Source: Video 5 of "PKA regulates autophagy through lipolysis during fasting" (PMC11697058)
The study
The authors fast Caenorhabditis elegans for short (4 h) or long (8 h) periods and study how lipid breakdown, PKA, AMPK and autophagy are related, and whether inducing autophagy early in fasting matters for the animal's behaviour and lifespan.

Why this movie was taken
It appears to belong to the set of bending-rate movies (Videos 1-5), in which worms are suspended in M9 buffer and body bends are analysed. The label printed in the frames is "Hyper atg-5 RNAi". We read this as a worm fed RNAi against the autophagy gene atg-5 and given the AMPK activator berberine (100 µM, 1 h) during short-term fasting, a treatment the authors use to induce "hyperactive autophagy". One worm is seen in a single panel, in what looks like plain transmitted light; no fluorescent marker is indicated. Strain, frame interval, playback speed and scale are not given. The video number and the reading of the label are inferred, as the caption says only "Supplementary material".

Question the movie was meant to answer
How does a worm with this treatment and knockdown move in liquid, and how often does its body bend?

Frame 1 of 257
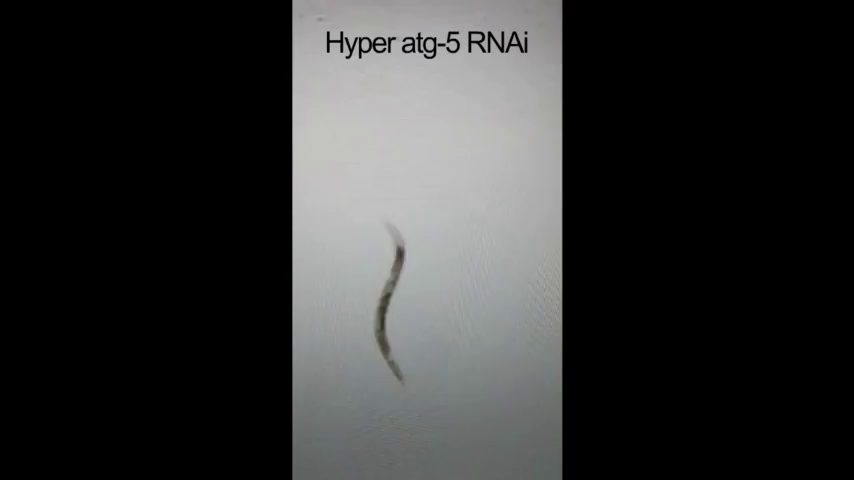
A *C. elegans* suspended in liquid swims by thrashing. Motor neurons along its nerve cords excite body-wall muscle on one side while GABA neurons relax the opposite side; stretch feedback helps pass each bend along the body, and the cuticle and internal pressure supply the elastic skeleton. Healthy adults typically bend about once or twice a second in buffer, so bending rate reads out the combined state of neurons, muscle and energy supply.

In fasting, AMPK normally responds to low energy and promotes autophagy, which recycles cell contents as fuel. Here berberine was probably used to push that pathway hard, while RNAi against atg-5, needed for LC3/GABARAP lipidation and autophagosome formation, should blunt it. The movie tests how the worm moves under that combination; it shows neither autophagy nor knockdown efficiency.

The worm now holds a shallow S, with opposite curvatures in its front and rear halves, so its muscles are contracted on different sides along the body. The clear end is probably the head and pharynx, since the dark, granule-rich intestine begins abruptly behind it. That end is smeared while the midbody is sharper, suggesting the head is mid-swing, but one frame cannot give a rate.

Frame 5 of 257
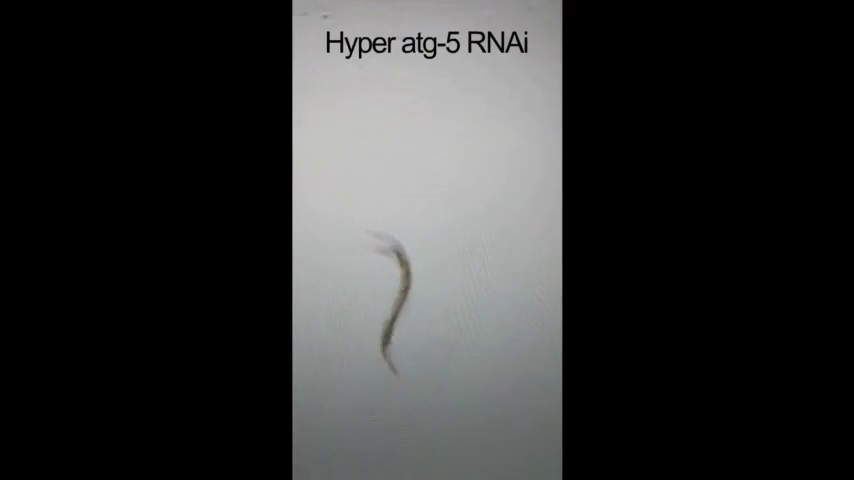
The worm is driving a bend from head to tail, the pattern of forward swimming. Its clear front end swings further toward the side it was already curving to, so the muscle on that inner side is probably still shortening while the opposite muscle lengthens. The peak of this front bend moves back from just behind the pharynx into the anterior gut region, and the opposite rear bend shifts from midbody close to the tail.

Because both bends travel away from the clear end, they support calling it the head. In other worms, forward bends are driven by B-type motor neurons, each segment sensing the bend ahead and following it; that probably operates here too.

The doubled head is two successive positions blended together, which shows the head is still moving fast. The pose updates only in steps, with some frames repeated, so this is part of one stroke and not yet a rate.

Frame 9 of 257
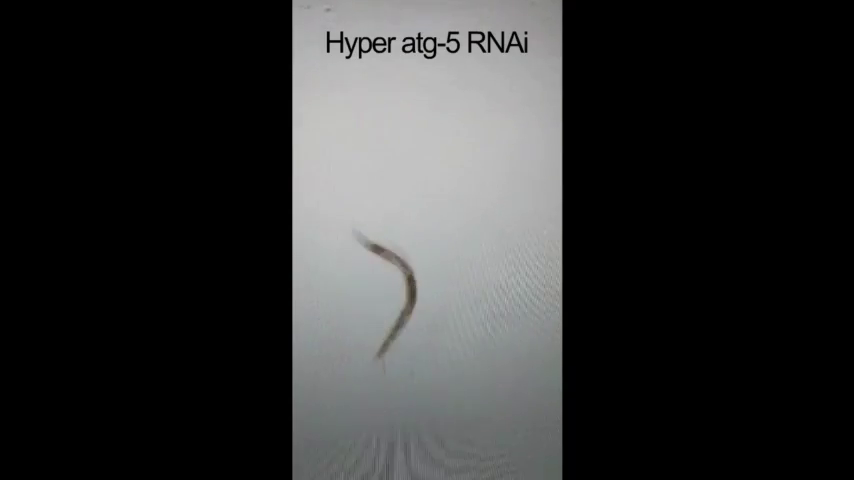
The worm passes its front bend back to the midbody and starts the return stroke at the head. The bend first deepens in the anterior gut region, then its peak reaches midbody while the front straightens and the head swings back outward. The clear head region now tilts slightly against the main bend, so muscle on the opposite side of the head is probably taking over while midbody muscle still holds the old bend.

The opposite bend near the tail has almost run off the end, turning the S into a broad C with a nearly straight rear. Only a faint spike beyond the dark gut still points the old way; it is probably the worm's clear, tapering tail, the last part to receive the new bend. In other worms swimming in low-viscosity fluid, the body wave is longer than the body (PMC4277086), so one bend can dominate like this.

Head-to-tail coordination therefore works in this worm despite the presumed treatment. Only one reversal has begun, so bending frequency remains unknown.

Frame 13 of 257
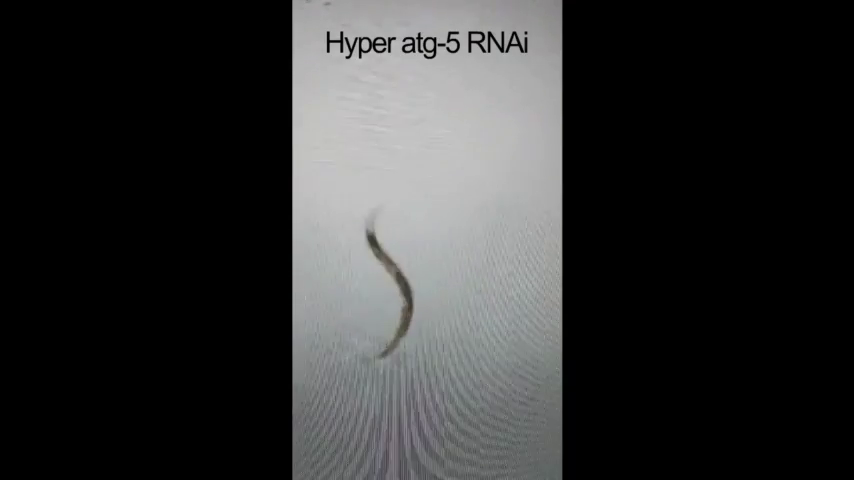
The worm completes the return stroke at its head and launches a new bend opposite to the old one. The clear head region now curves to the other side, with the new bend just behind the pharynx, while the old bend has moved from midbody into the rear half and draws the tail inward. Muscle on opposite sides is therefore probably active in front and rear, with the straighter anterior gut region between them switching sides.

This S is roughly the mirror image of the first pose, so the worm has made about half a swimming cycle in 12 frames. The head's alternation and the backward-travelling wave both work here, but without the frame interval this gives no bends per second, and one stroke cannot show fatigue or pausing.

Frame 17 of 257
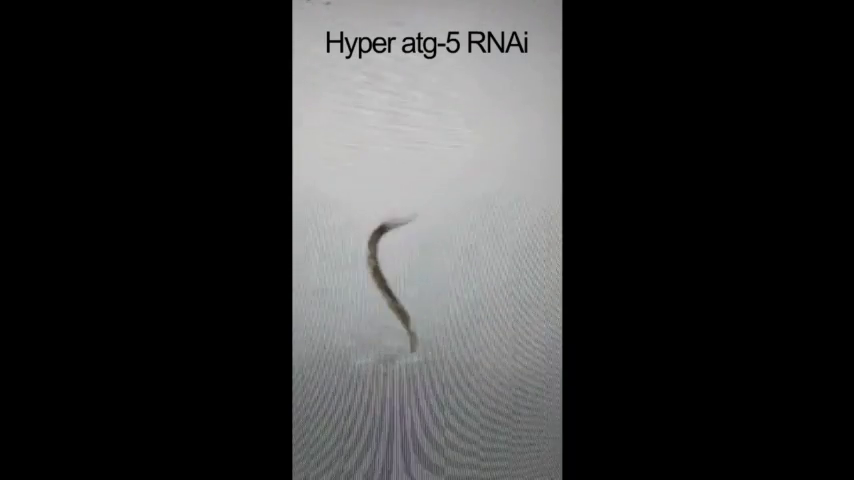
The worm now makes the counter-stroke, bending the front of its body to the side opposite its first stroke. The clear head swings until it lies at a steep angle to the midbody, and the peak of the new bend moves from just behind the pharynx into the anterior gut region. Muscle on that inner side is probably still shortening while the opposite side is released.

Meanwhile the previous bend drains out through the tail: it moves from the rear half to a small curve near the tip, leaving the midbody almost straight as it switches sides. That bend has now travelled nearly the whole body in about 16 frames without stalling, as expected if each segment follows the one ahead.

The pose roughly mirrors the first stroke at frame 5, so the worm can bend strongly to both sides. This argues against gross one-sided weakness in this worm, but leaves bending rate and endurance open, as well as any effect of atg-5 knockdown.

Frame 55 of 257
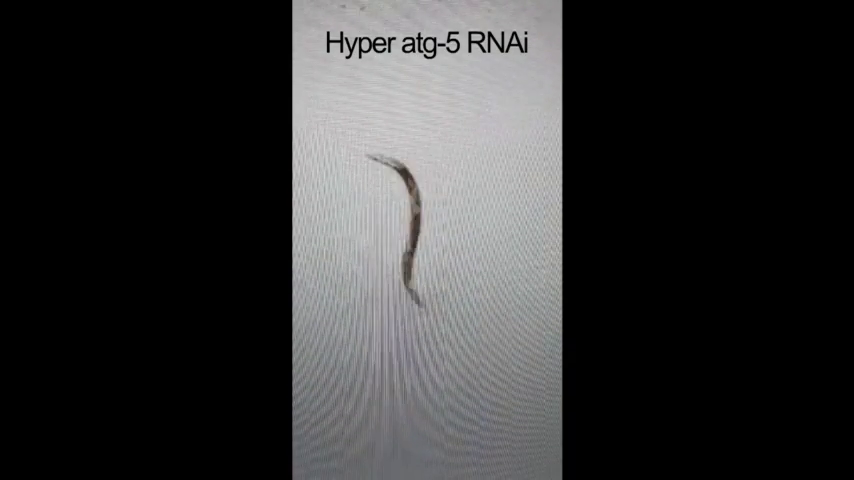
The worm keeps up regular forward swimming: since the last note it has swung its head from side to side through a little over two full alternations, sending each bend back toward the tail. It first regains its opening pose at about frame 21. In the latest cycle the front bend deepens into a C that involves much of the body, the head reverses to form an S, and an opposite C follows before the worm returns to its present S. Both sides bend strongly, with no persistent kink, coil or one-sided posture, although the midbody has usually bent deeper toward one side.

The opening alternation took about 19–20 frames and the later ones about 14–17. The worm may have begun with one slow stroke and then picked up its rhythm, but early poses are sparsely updated, so this is uncertain. The body straightens quickly between C bends, probably because opposing muscle contracts while the stretched cuticle and pressurized body recoil.

The continued strokes argue against early stalling or obvious exhaustion. Whether atg-5 knockdown changes bending rate still needs real timing and control worms.

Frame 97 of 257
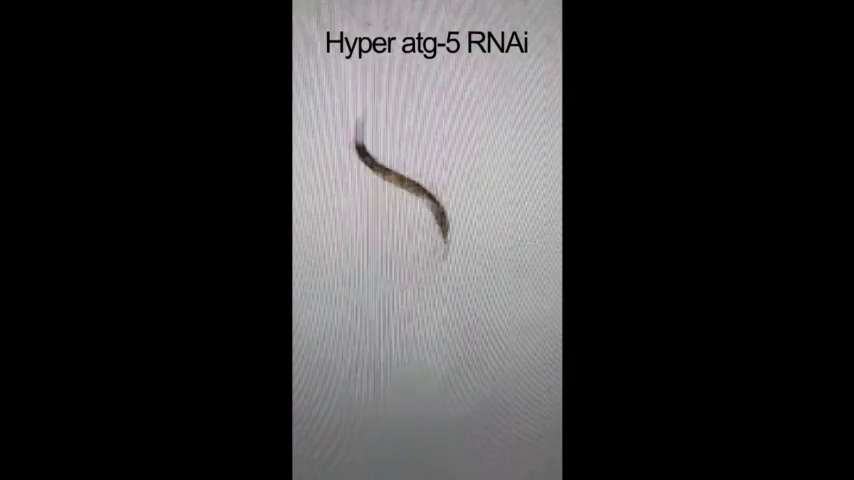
The worm has settled into a steady swimming rhythm, so its motor circuit and muscles are holding their pace. In the latest cycle the head swings from one side to the other and back, and each front bend travels tailward before the worm regains nearly the same S after about 16–17 frames. This is close to the previous cycles, so apart from the slow opening stroke the pace has barely changed.

The two half-cycles are unequal in the midbody. The worm bends it deeper on one side in each cycle here and holds that side for about 10 frames, against about 7 for the other. It is the same side as in the opening strokes, and the body axis has swung about 20 degrees toward it, so the worm is probably steering in a curve. Worms in liquid bend dorsoventrally, so one muscle set may be contracting more strongly, but muscle activity is not recorded and the dish may also have turned.

The strokes show no obvious loss of depth or coordination, so this worm apparently still supplies enough ATP for repeated contraction. If atg-5 knockdown worked, any cost is not visible as failure within this stretch; a modest slowing would need calibrated timing and controls.

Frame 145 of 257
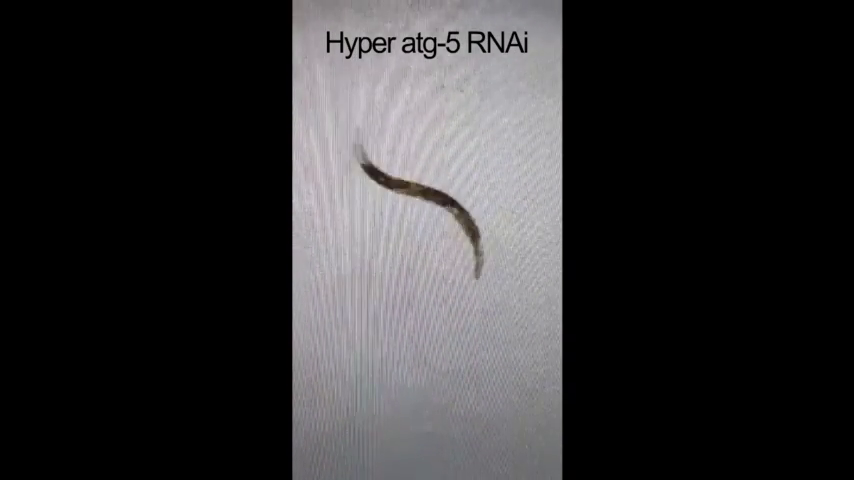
The worm is still swimming at the pace it had before, so its motor rhythm is stable rather than winding down. It regains nearly the same S after about 16 frames in this latest cycle, and the 48 frames since the last note fit three such cycles. Its two opposite C bends come about eight frames apart, so muscle on both sides is getting its turn on time.

The worm's midbody bends are now more even: in one cycle both sides reach the same depth, and in the next two the same side as before is still about a fifth deeper. The body axis has turned only another 10 degrees or so. A smaller bias with a slower turn fits gentle steering better than a weak muscle side, though it cannot prove it. At the peak of the second C, the clear head already curves back while the midbody holds the old bend. The reversal therefore still starts at the head and spreads tailward, probably through the same stretch-coupled motor neurons.

The worm looks larger, probably from a change in camera framing, so neither stretching nor swimming distance can be inferred. Sustained rhythm argues against fatigue so far, but says nothing about how well atg-5 was silenced.

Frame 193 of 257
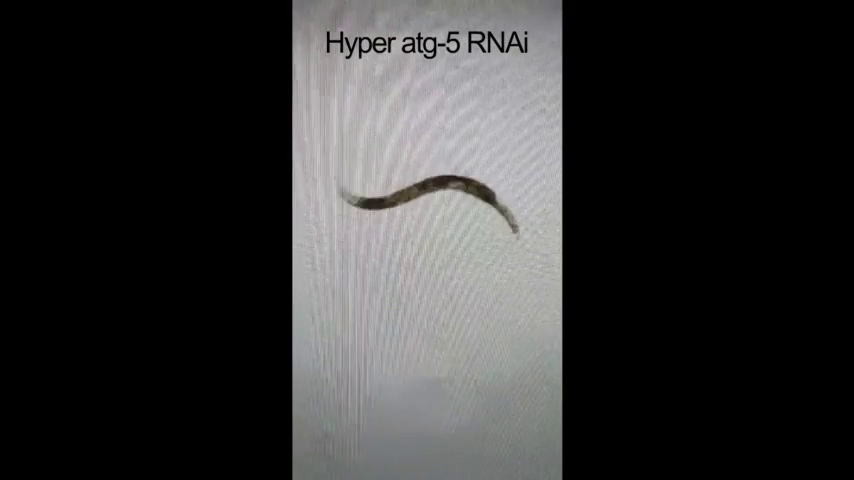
The worm is still holding its swimming rhythm while its body axis turns. Its latest cycle again takes about 16 frames from one S to nearly the same S, and the 48 frames since the last note again fit three cycles. If that pace held throughout, the worm has now made roughly a dozen full alternations without visible slowing.

Each bend still starts at the head and reaches the rear as the head begins the opposite one, so coupling along the body remains intact. The midbody again bends clearly deeper on the side that has been favoured since the start, by roughly 30–60%. Over the same three cycles the body axis swings about 30 degrees toward that side. The worm is therefore probably steering through a slightly stronger bend on one side, although a turning dish could add to the change, and a lasting difference between dorsal and ventral muscle would look the same.

Continued deep bends suggest that the muscle's ATP supply keeps up with demand over this short swim. With atg-5 presumably reduced, existing fuel or residual autophagy could both suffice; the movie cannot distinguish them.

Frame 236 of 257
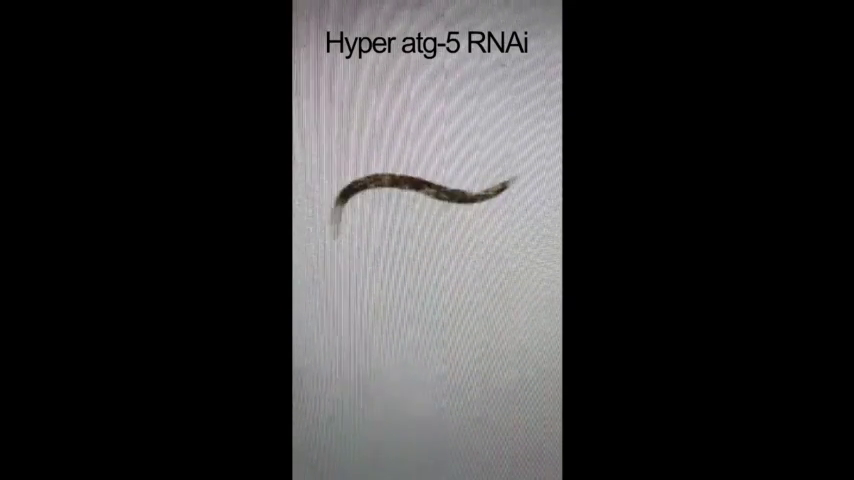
The worm is still swimming forward at about the same pace, so its motor rhythm persists near the end of the movie. Its latest alternation again takes about 16 frames. The present S is nearly the mirror image of the last one, which fits roughly two and a half cycles since then.

Within this cycle, a bend forms behind the head, becomes a deep midbody C, then moves into the rear as the head begins the opposite bend. The following bend makes the same trip on the other side. Motor neurons and muscles therefore still alternate and pass curvature tailward, with no visible pause, coil or paralysed region. The midbody remains somewhat deeper on its favoured side, and the body axis has turned nearly 20 degrees further that way.

The worm has probably completed 14–15 alternations, and its midbody bends are as deep as a few cycles ago, so contraction is not visibly weakening. Repeated bending argues against severe locomotor failure in this animal. Whether atg-5 RNAi preserves or reduces bending after presumed berberine treatment still requires calibrated rates and matched controls.

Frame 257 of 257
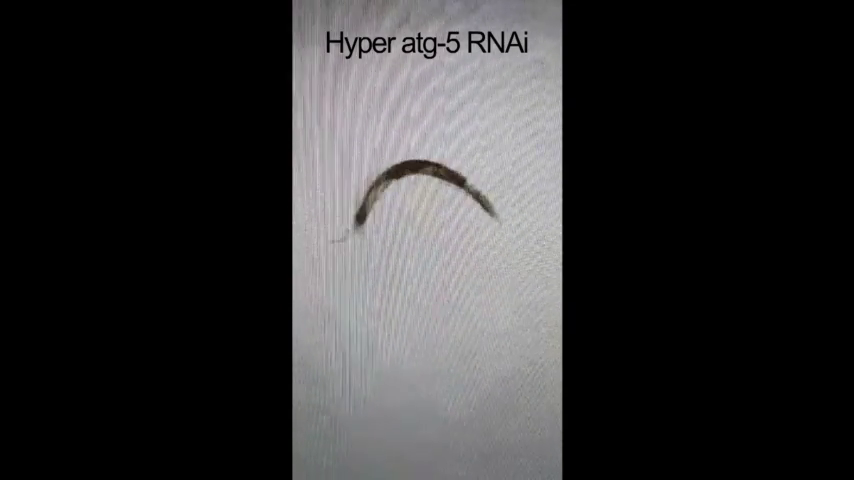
The worm ends the movie still swimming, with its head already starting the next reversal. Since the last note it has sent a bend tailward on each side, regained nearly the same S after about 15–16 frames, and deepened that into a broad C. The midbody now holds this C while the anterior gut region straightens and the clear head flicks outward, so muscle opposite the C is probably taking over at the front first.

At this pace the worm has made about 16 full alternations with no visible pause. If the movie plays in real time at about 30 frames per second, that is nearly two alternations per second, but neither value is given. The companion movie of the worm labelled Control is a better yardstick: that worm needs only about 11.4 frames per alternation, so this one bends about 30% more slowly if both movies play at the same speed.

Autophagy generally supplies cells over minutes to hours, so a swim this short probably reflects the muscle and nerve state built up during fasting. One worm per condition cannot assign the difference to atg-5 RNAi.

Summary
The *C. elegans* swims by sending dorsoventral bends from head to tail. Muscle on one side contracts while the other side is released; in other worms, stretch-sensitive motor neurons pass each bend backward, and the cuticle and internal pressure help the body recoil.

The worm opens in a shallow S and reaches roughly its mirror image by frame 13. After one slower opening alternation of about 19–20 frames, it alternates without visible pause, coil or lasting kink. Midbody curvature gives about 16.3 frames per full alternation (mostly 15–18), with no progressive slowing and no loss of bend depth to the end. Bends start at the clear head end and run tailward, as in forward swimming. The midbody bends deeper on the same side in nearly every cycle, while the body axis turns about 90 degrees toward that side. At frame 257 the worm holds a broad C as its front end starts the next reversal.

Muscle ATP supply apparently meets demand throughout. Autophagy, berberine action and atg-5 silencing are not visible.

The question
Partly answered. The worm swims forward with regular, coordinated bends to both sides, making about 16 full alternations in 257 frames, each containing two opposite C bends.

The bending rate per second cannot be stated, because frame interval and playback speed are unknown; at 30 frames per second in real time it would be about 1.8 full alternations per second. Companion movies repeat about every fourth frame in the same way, so they probably play at the same speed. Measured alike, one alternation takes about 11.4 frames in the worm labelled Control (mmc4), 11.7 in the worm labelled DR (mmc6) and 20.5 in the worm labelled Hyper (mmc7); the worm labelled FCCP (mmc5) bends slowly and irregularly. This worm therefore bends about 25% faster than the Hyper worm but about 30% slower than the control. That ordering fits a partial rescue by atg-5 RNAi, but one worm per condition cannot establish it, and worm-to-worm variation is unknown.

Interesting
1. The worm's pace falls between the Hyper and Control worms, yet its bends remain deep and coordinated. A slowed rhythm with intact wave travel might mean that excess autophagy affects the rhythm-setting circuit or muscle speed more than coordination, and that knockdown only partly prevents it; an autophagy-independent effect of berberine is also possible. The difference between these movies is clear, its cause is not. Bending rates in many worms, with atg-5 RNAi alone and an autophagy reporter, would test this.

2. The worm's body axis turns about 90 degrees over the movie, about 65 degrees of it between frames 55 and 193, toward the side on which its midbody bends deeper (typically by about a third). Repeated small dorsal or ventral biases could steer it, although dish rotation is possible and the turn per cycle does not follow the bias exactly. Tracking against a fixed landmark while imaging dorsal and ventral muscle calcium would separate them.

3. The worm's dark gut is interrupted by pale bands that keep their places along the body through the movie, and roughly the last fifth stays pale. The dark parts may be gut granules and remaining fat, and the pale parts gonad or depleted gut. The pattern is stable, but its identity is uncertain. DIC, lipid staining and lysosomal markers in fed, fasted and atg-5 RNAi worms would identify it.

